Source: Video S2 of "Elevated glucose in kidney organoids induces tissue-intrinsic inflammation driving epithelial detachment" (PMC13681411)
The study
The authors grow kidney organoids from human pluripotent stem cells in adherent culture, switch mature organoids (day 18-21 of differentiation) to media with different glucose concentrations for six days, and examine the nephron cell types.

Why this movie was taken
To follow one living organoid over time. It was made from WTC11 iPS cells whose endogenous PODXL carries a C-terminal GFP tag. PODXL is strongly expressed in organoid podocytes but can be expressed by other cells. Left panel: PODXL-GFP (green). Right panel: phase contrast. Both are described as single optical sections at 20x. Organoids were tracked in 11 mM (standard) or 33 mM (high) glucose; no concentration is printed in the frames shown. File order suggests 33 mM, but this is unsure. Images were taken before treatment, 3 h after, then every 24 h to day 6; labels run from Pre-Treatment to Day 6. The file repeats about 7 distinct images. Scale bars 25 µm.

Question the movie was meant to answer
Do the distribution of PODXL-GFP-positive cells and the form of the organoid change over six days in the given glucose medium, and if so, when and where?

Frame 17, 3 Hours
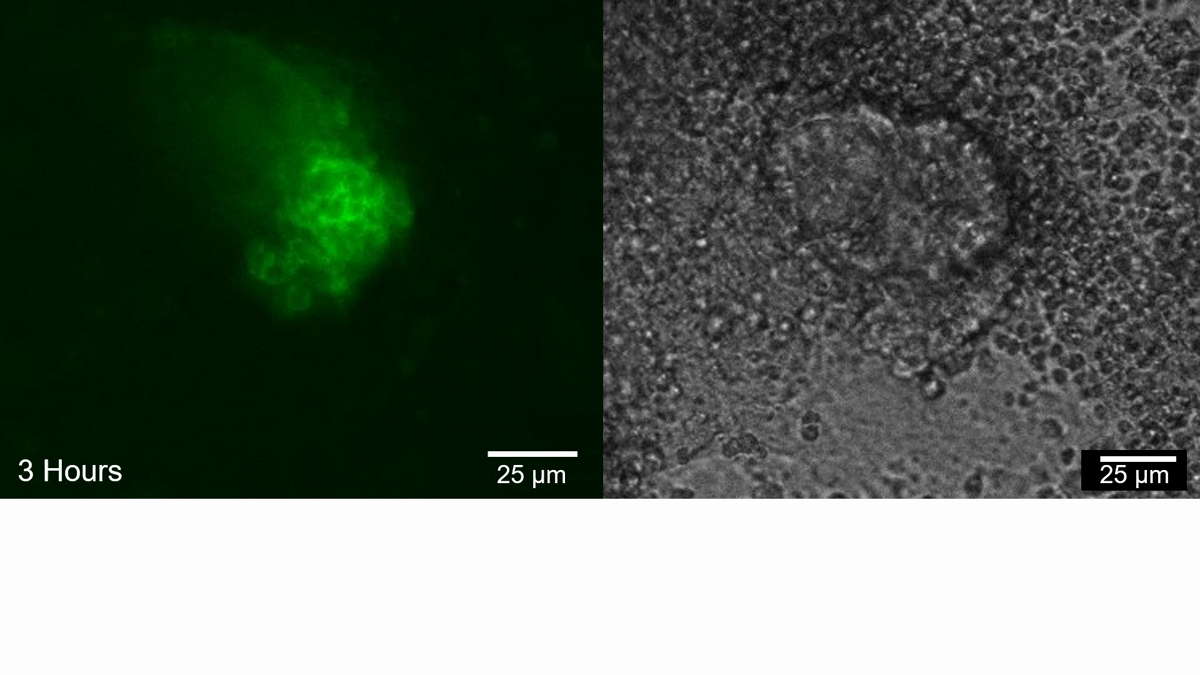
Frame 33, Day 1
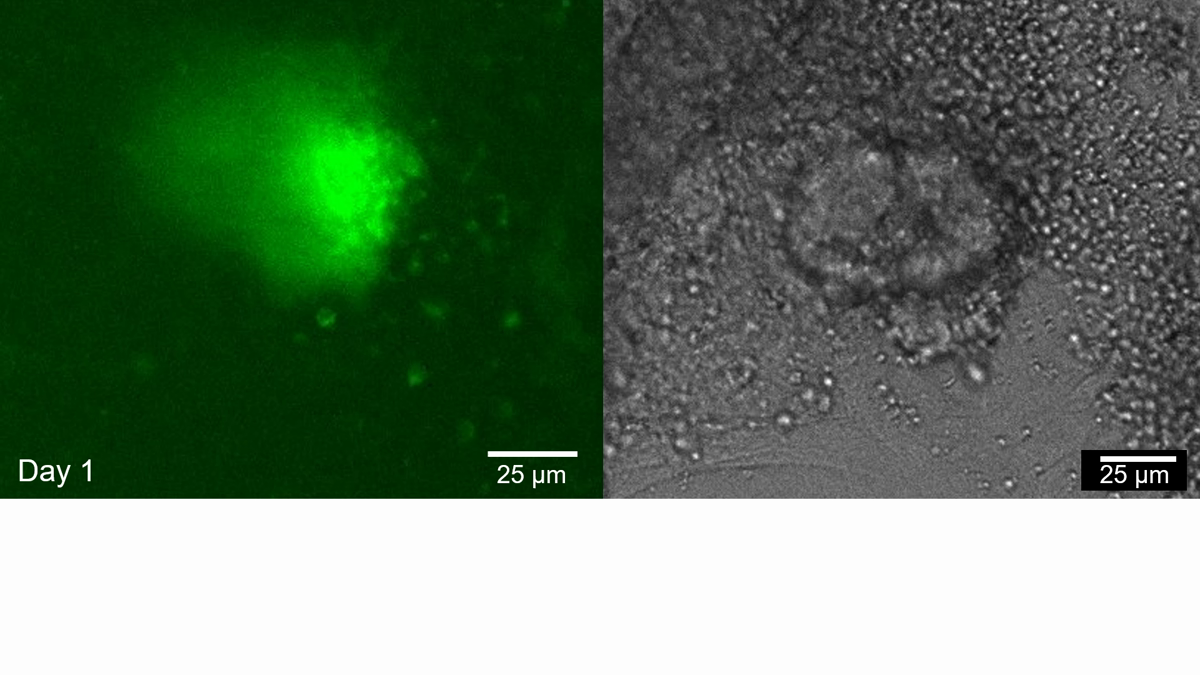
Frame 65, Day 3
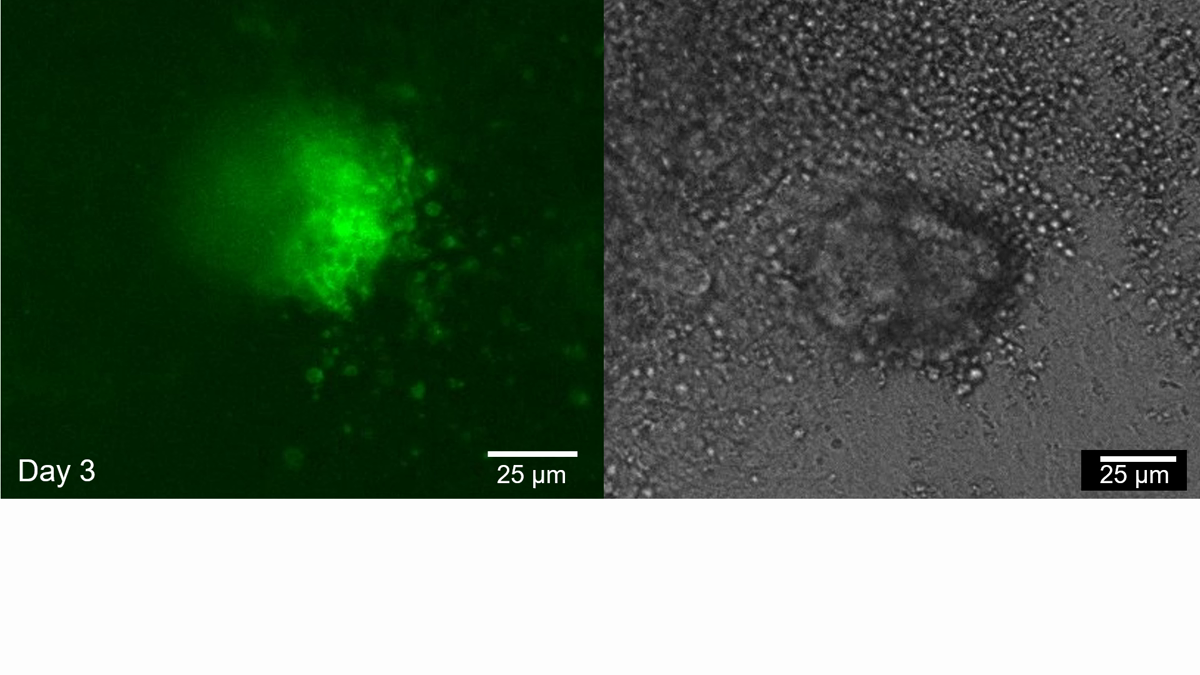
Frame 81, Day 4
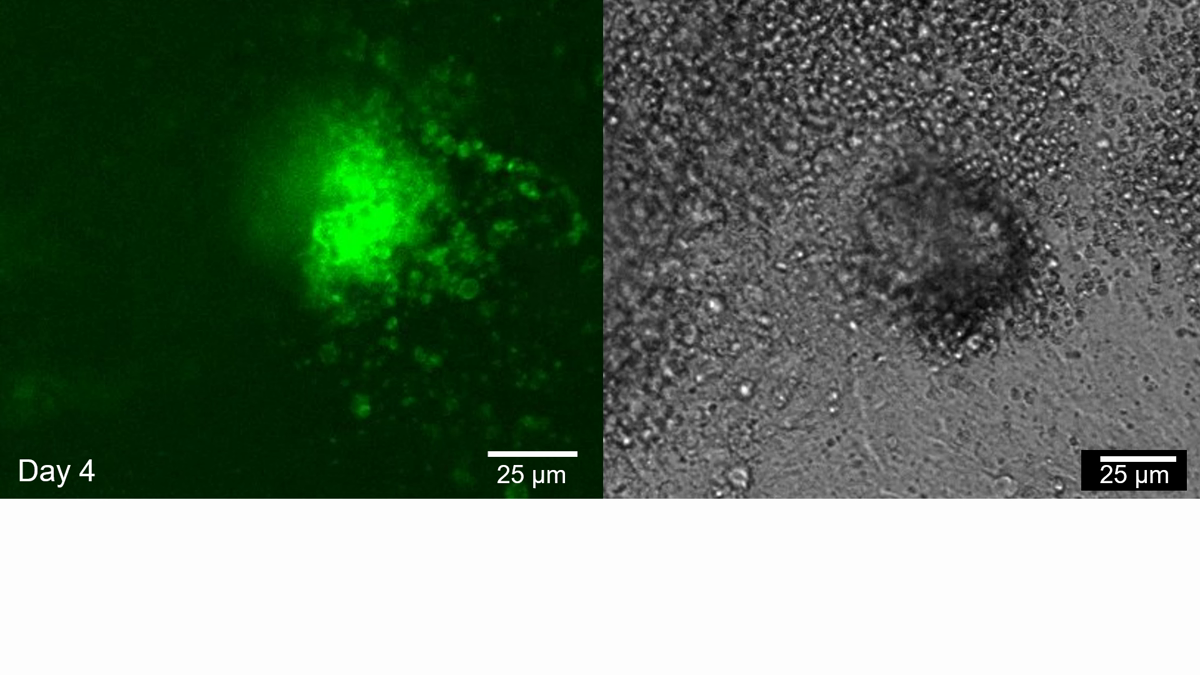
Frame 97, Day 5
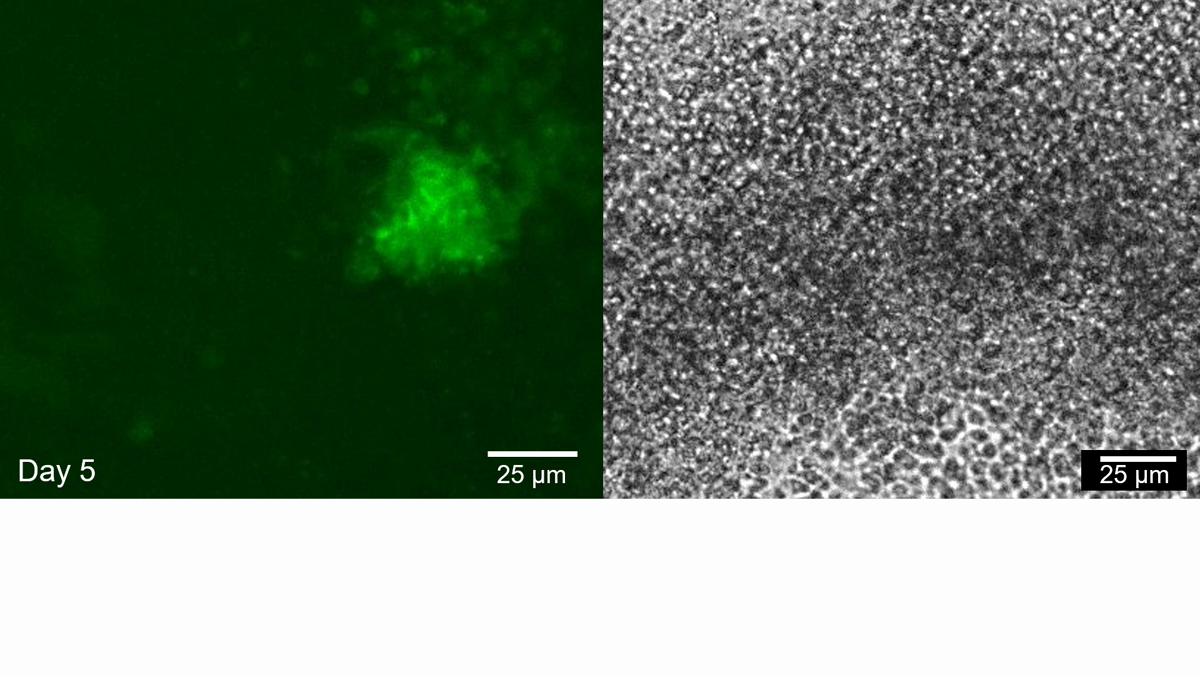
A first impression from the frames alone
Podocyte-like cluster sheds hollow PODXL-GFP bodies whose whole outline is labelled, suggesting lost apical restriction or whole-cell detachment. Seen: a few loose positive bodies exist before treatment and on day 1. Many more lie near a frayed edge on day 3, and more again on day 4. Many are hollow, with PODXL around the visible circumference, while much of the core stays packed. Established: PODXL is normally apical in podocytes, is anti-adhesive and is linked to actin. Inference: a complete outline could mean whole cells rounded up and lost polarity, so PODXL spread over the entire surface and may itself aid detachment. Blebs, apoptotic bodies or inside-out fragments would also look hollow. Loss as separate bodies from a persisting core resembles detachment more than uniform lysis. Neither viability nor a glucose cause is shown.

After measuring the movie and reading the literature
Kidney organoid sheds podocyte bodies, as already published
Green podocyte-like bodies collect beside the kidney organoid and peak on day 4, but the paper already reports this, and only about 1 in 30 to 40 of them shows the closed bright outline on which the polarity-loss idea rests.

The deciding tests come first. Whether the bodies are living cells that lost polarity needs nuclear, death and basolateral labels, and none can be run on this movie. The test that could be run, for a complete PODXL outline, came out against the claim: a closed ring in one of 31 bodies on day 3 and one of 40 on day 4. The test found every synthetic shell, even when blurred, and no isolated filled disc; crowded filled discs could fake rings. Looser versions, giving four each or about a third of bodies, were dropped because neighbouring discs usually pass them. A few rings remain convincing by eye.

What is seen is simpler. A packed cluster of PODXL-GFP-positive cells, probably podocytes, gains separate positive bodies on its free side while a bright core persists. Blobs outside it number 13 before treatment, 5 at 3 h, 19 on day 1, 38 on day 3, 55 on day 4 and 31-37 later. Two other thresholds also peak on day 4, though one shows little change from day 1 to day 3. Brightness, saturation and focus vary between images, so counts are semi-quantitative. The image labelled Day 2 is the Day 1 image with a new digit. The one other movie also gains bodies, unevenly; the printed 11 mM series shows none obvious. This is two organoids, without a matched control movie.

The source paper already reports this: progressive outgrowth of PODXL+ cells with many more detached cells by day 4, citing these videos. In fixed organoids the authors report whole nuclei, membrane ZO-1, WT1 and SYNPO in detached cells, and no excess death. Figure S3A shows WT1 nuclei encircled by PODXL, but also many dots without an obvious nucleus. Such dots also appear in control wells of Figure S4F. PODXL/SYNPO overlap falls at 33 mM, and Figure S2A marks the intact/detached ratio but not detached area as significant. The printed scale makes bodies about 3.4 µm wide, but that scale is doubtful.

I infer a mixture, mainly detached cells (about 60%) with debris or vesicles. Glucose as cause, loss of apical restriction, and PODXL aiding release are untested here; the searched text does not mention polarity. Detachment of viable podocytes is established in glomerular disease. The decisive experiment is a live z-stack with nuclear, death and basolateral labels in 11 and 33 mM glucose. The accumulation is real and published; the novel detail is overstated.

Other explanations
(1) Blebs, apoptotic bodies, vesicles or other debris as the main source: about 30%, and probably part of the mixture. For: size by the printed bar; dots without obvious nuclei in Figures S3A and S4F. Against: whole nuclei reported in detached cells and no excess death; but those assays cover whole wells, and the LDH curve for 20% DMSO lies only modestly above the others.
(2) Polarity loss with whole-surface PODXL that itself drives detachment: about 5%. For: a few rings by eye and cells with PODXL around a WT1 nucleus in Figure S3A. Against: closed rings in 1 of 31 and 1 of 40, crowding makes false rings, ZO-1 at the membrane, and no time order.
(3) Focus or display change explains most of the rise: about 10%. For: grey levels, saturation and focus vary; at the fixed threshold day 1 (39) is close to day 3 (45). Against: all three thresholds peak on day 4 and the second movie also gains bodies.
(4) Outward migration or new PODXL expression instead of shedding: not excluded and can overlap with the main explanation; the authors write outgrowth and migrating outwards.

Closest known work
PMC13681411 (opened: passages and supplement), the nearest: same movie, same detachment, same day 4 timing. Left as new is only the outline and polarity reading, which my count does not support. PMC12440011 (preprint, passages opened): same result, detached cells called viable with cobblestone ZO-1. PMC8645964 (review, opened): viable podocytes detach in glomerular disease and can be cultured from urine; warns that podocalyxin alone does not prove a podocyte; in vivo. PMC8016639 (opened, abstract and methods passages): podocalyxin-GFP in MDCK cells converges on the apical surface as they polarise; polarisation impaired in suspension; no podocytes or glucose. PMC7530666 (opened, searched words not found; abstract only): podocalyxin-positive urinary podocytes by flow cytometry. PMC9897673 and PMC1796660 (abstracts only): cortical targeting of podocalyxin and invasion; its anti-adhesive and microvillus roles.

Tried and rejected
First grey-level survey included the white margin (repeated). First ring script crashed and was rewritten. The looser ring tests were rejected after calibration: neighbouring filled discs pass them most of the time. The strict test fails only in crowds, so its few hits are if anything too many. Phase autocorrelation gave weak peaks (0.004-0.05) and only hints at a scale error. Single bodies could not be tracked. Figure 2 could not be opened.

